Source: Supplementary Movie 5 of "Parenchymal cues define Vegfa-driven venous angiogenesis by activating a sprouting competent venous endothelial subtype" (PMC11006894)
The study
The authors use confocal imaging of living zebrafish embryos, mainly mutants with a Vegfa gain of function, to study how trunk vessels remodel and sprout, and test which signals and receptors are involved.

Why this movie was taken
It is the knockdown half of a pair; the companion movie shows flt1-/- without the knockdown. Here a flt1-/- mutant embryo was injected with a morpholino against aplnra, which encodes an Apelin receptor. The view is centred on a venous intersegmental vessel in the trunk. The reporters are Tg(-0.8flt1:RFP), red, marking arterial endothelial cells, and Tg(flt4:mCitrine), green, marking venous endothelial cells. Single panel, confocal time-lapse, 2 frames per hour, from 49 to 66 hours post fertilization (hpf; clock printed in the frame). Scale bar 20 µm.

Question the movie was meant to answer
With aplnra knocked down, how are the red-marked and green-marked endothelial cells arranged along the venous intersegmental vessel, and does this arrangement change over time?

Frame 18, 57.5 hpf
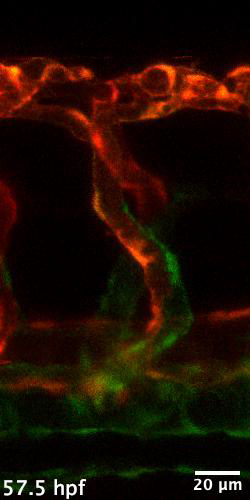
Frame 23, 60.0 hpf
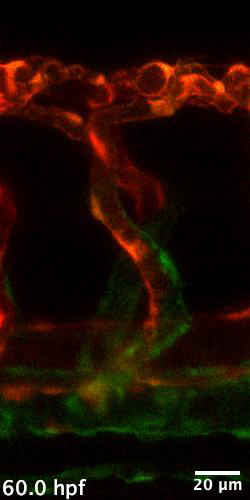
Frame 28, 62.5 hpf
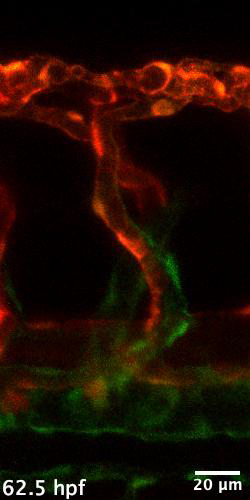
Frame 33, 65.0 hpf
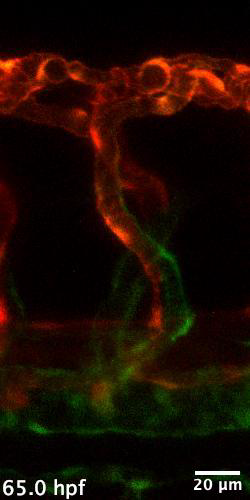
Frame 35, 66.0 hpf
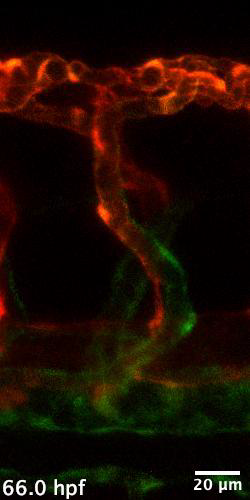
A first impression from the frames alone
The arterial cell body shifts dorsally while its lower end stays at the level of the aortic roof. The RFP-rich mid-vessel region moves about 16 µm dorsally from 62.5 hpf, mostly in one step after 65 hpf, and the wall behind it thins. The bright RFP patch at its lower end does not move in 17 h, and it lies at the height of the dorsal aorta's RFP-marked roof. From established knowledge, an intersegmental vein starts as a sprout from that roof and later loses the aortic link. Inference: arterial-derived endothelium may remain anchored near its former aortic junction, so that cell bodies migrate but rear detachment fails or is late. Apelin receptor signalling could then act on release as well as on directed movement. Against this, the body lands where another arterial-derived cell lay, so brightening or overlap could mimic part of the jump.

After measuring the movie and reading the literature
Upper artery-derived cell climbs; lower patch stays put
In one zebrafish vein an artery-derived cell body climbs 15 to 18 micrometres near the end of the film while a second red patch near the aorta stays in place; the authors already mark these as two separate cells, and the one companion film without the knockdown also has a red patch that stays put.

What cannot be tested comes first: whether the two red regions are one cell, and whether the lower one touches the aorta. That needs nuclei, junctions and z-stacks, and this is one maximum projection of one embryo that the legend calls tilted.

Trunk intersegmental veins begin as arterial sprouts. After joining the cardinal vein they lose the aortic link, and arterial cells move up against the flow as venous cells replace them. The movie asks whether this fails when aplnra is knocked down in flt1-/-.

The observation is real. The mid-vessel body moves 15-18 µm between frames 28 and 35, of which 9-11 µm falls in one 30-minute step, at all four thresholds tried, while the aorta region shifts by half a pixel at most. It lands where an orange cell lay, but that colour had gone before it arrived, and red lost below is mostly regained above. Saturation leaves a small chance of brightening. The body had first drifted about 10 µm ventrally, and the wall thinned before the big step, not behind it. The patch keeps its place relative to the aortic roof, though it fades and is often double.

The interpretation, one cell with its rear anchored at the former aortic junction, is not supported. In Supplementary Figure 9n the authors follow this embryo with a yellow arrowhead on the moving body and a separate orange one on the patch, and call both arterial cells. In 1 of 1 comparable movie without morpholino a red patch also sits above the aortic roof for all 35 frames, 42.7 ± 1.4 µm from the aortic floor. Staying put therefore does not require receptor knockdown, although there a red arterial tube persists beside the vein. Supplementary Figure 7 shows unchanged artery to vein ratios.

Two measurements go against me. The red line between body and patch never breaks in 11 of 11 frames sampled, so the image alone does not prove two cells. The step is fast: the 99th percentile of 20-minute nuclear steps is 8-9 µm, although 7 of 20 tracks exceed 10.6 µm within 40 minutes.

A remnant of the regressing aortic link remains possible, since two green peaks lie to the right of the red line at one level from about frame 16; that too is a known kind of event.

My reading, at about 70%, is two artery-derived cells behaving differently, already displayed in the source paper. Nothing here tests how Apelin receptor acts; I put rear release at 5%.

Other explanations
1. One stretched cell with its rear anchored at the old aortic junction (first reader), about 12%. For: continuous red line in 11 of 11 frames, thinning behind the body, patch at roof height. Against: two arrowheads, patch without MO, patch splits into two maxima, thinning precedes the big step, tilted maximum projection. 2. Patch and strand are a remnant of the regressing aortic link beside the green-lined vein, about 14%. For: at y295 two green peaks (about x 166 and 182) lie right of the red peak (153-157) from frames 16-20 on; such regression is documented. Against: no z data; at y310 a green peak coincides with the red throughout, apart from frame 1-5 offset of 7 px. 3. Upper cell brightens and lower dims without movement, about 4%: disfavoured by paired redistribution and colour, not excluded because of saturation. 4. Drift or splicing: no sign.

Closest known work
Nearest: PMC11006894 (source, opened): same embryo, both regions marked as two cells; what is left as new is only the measured step size and the untested anchoring idea. PMC6294260 (opened): arterial ECs of wild-type intersegmental veins migrate against flow into the DLAV; with reduced flow the dorsal part stays arterial; no aplnra. PMC6737902 (opened): three-way connections, the aortic one regressing through thin membrane links and unicellular bases; no apelin. PMC4895482 (opened): Aplnr controls endothelial polarity, through aplnrb, aplnra+/- similar to wild type; no vein replacement. PMC7567607 (opened, abstract and introduction passages only): Apelin-defective cells remain in the aorta in mosaics; nearest to a 'leaving' role, but in primary sprouting. PMC4401640, PMC3795766: search results only, not opened.

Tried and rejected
Drift and splicing. Brightening as cause of the jump: summed red and colour disfavour it. Threshold choice: jump holds at four thresholds. Unusual speed: fast but within the nuclear range (linking can swap nuclei). A gap between body and patch that would show two cells: looked for, not found in 11 of 11 frames, which goes against my reading. Nuclear kymograph not used because painted arrowheads contaminate it. Movie 4 right-side roof gradients in a check jumped to the floor and were discarded; the floor distance was used. Six searches found no direct report of anchoring.

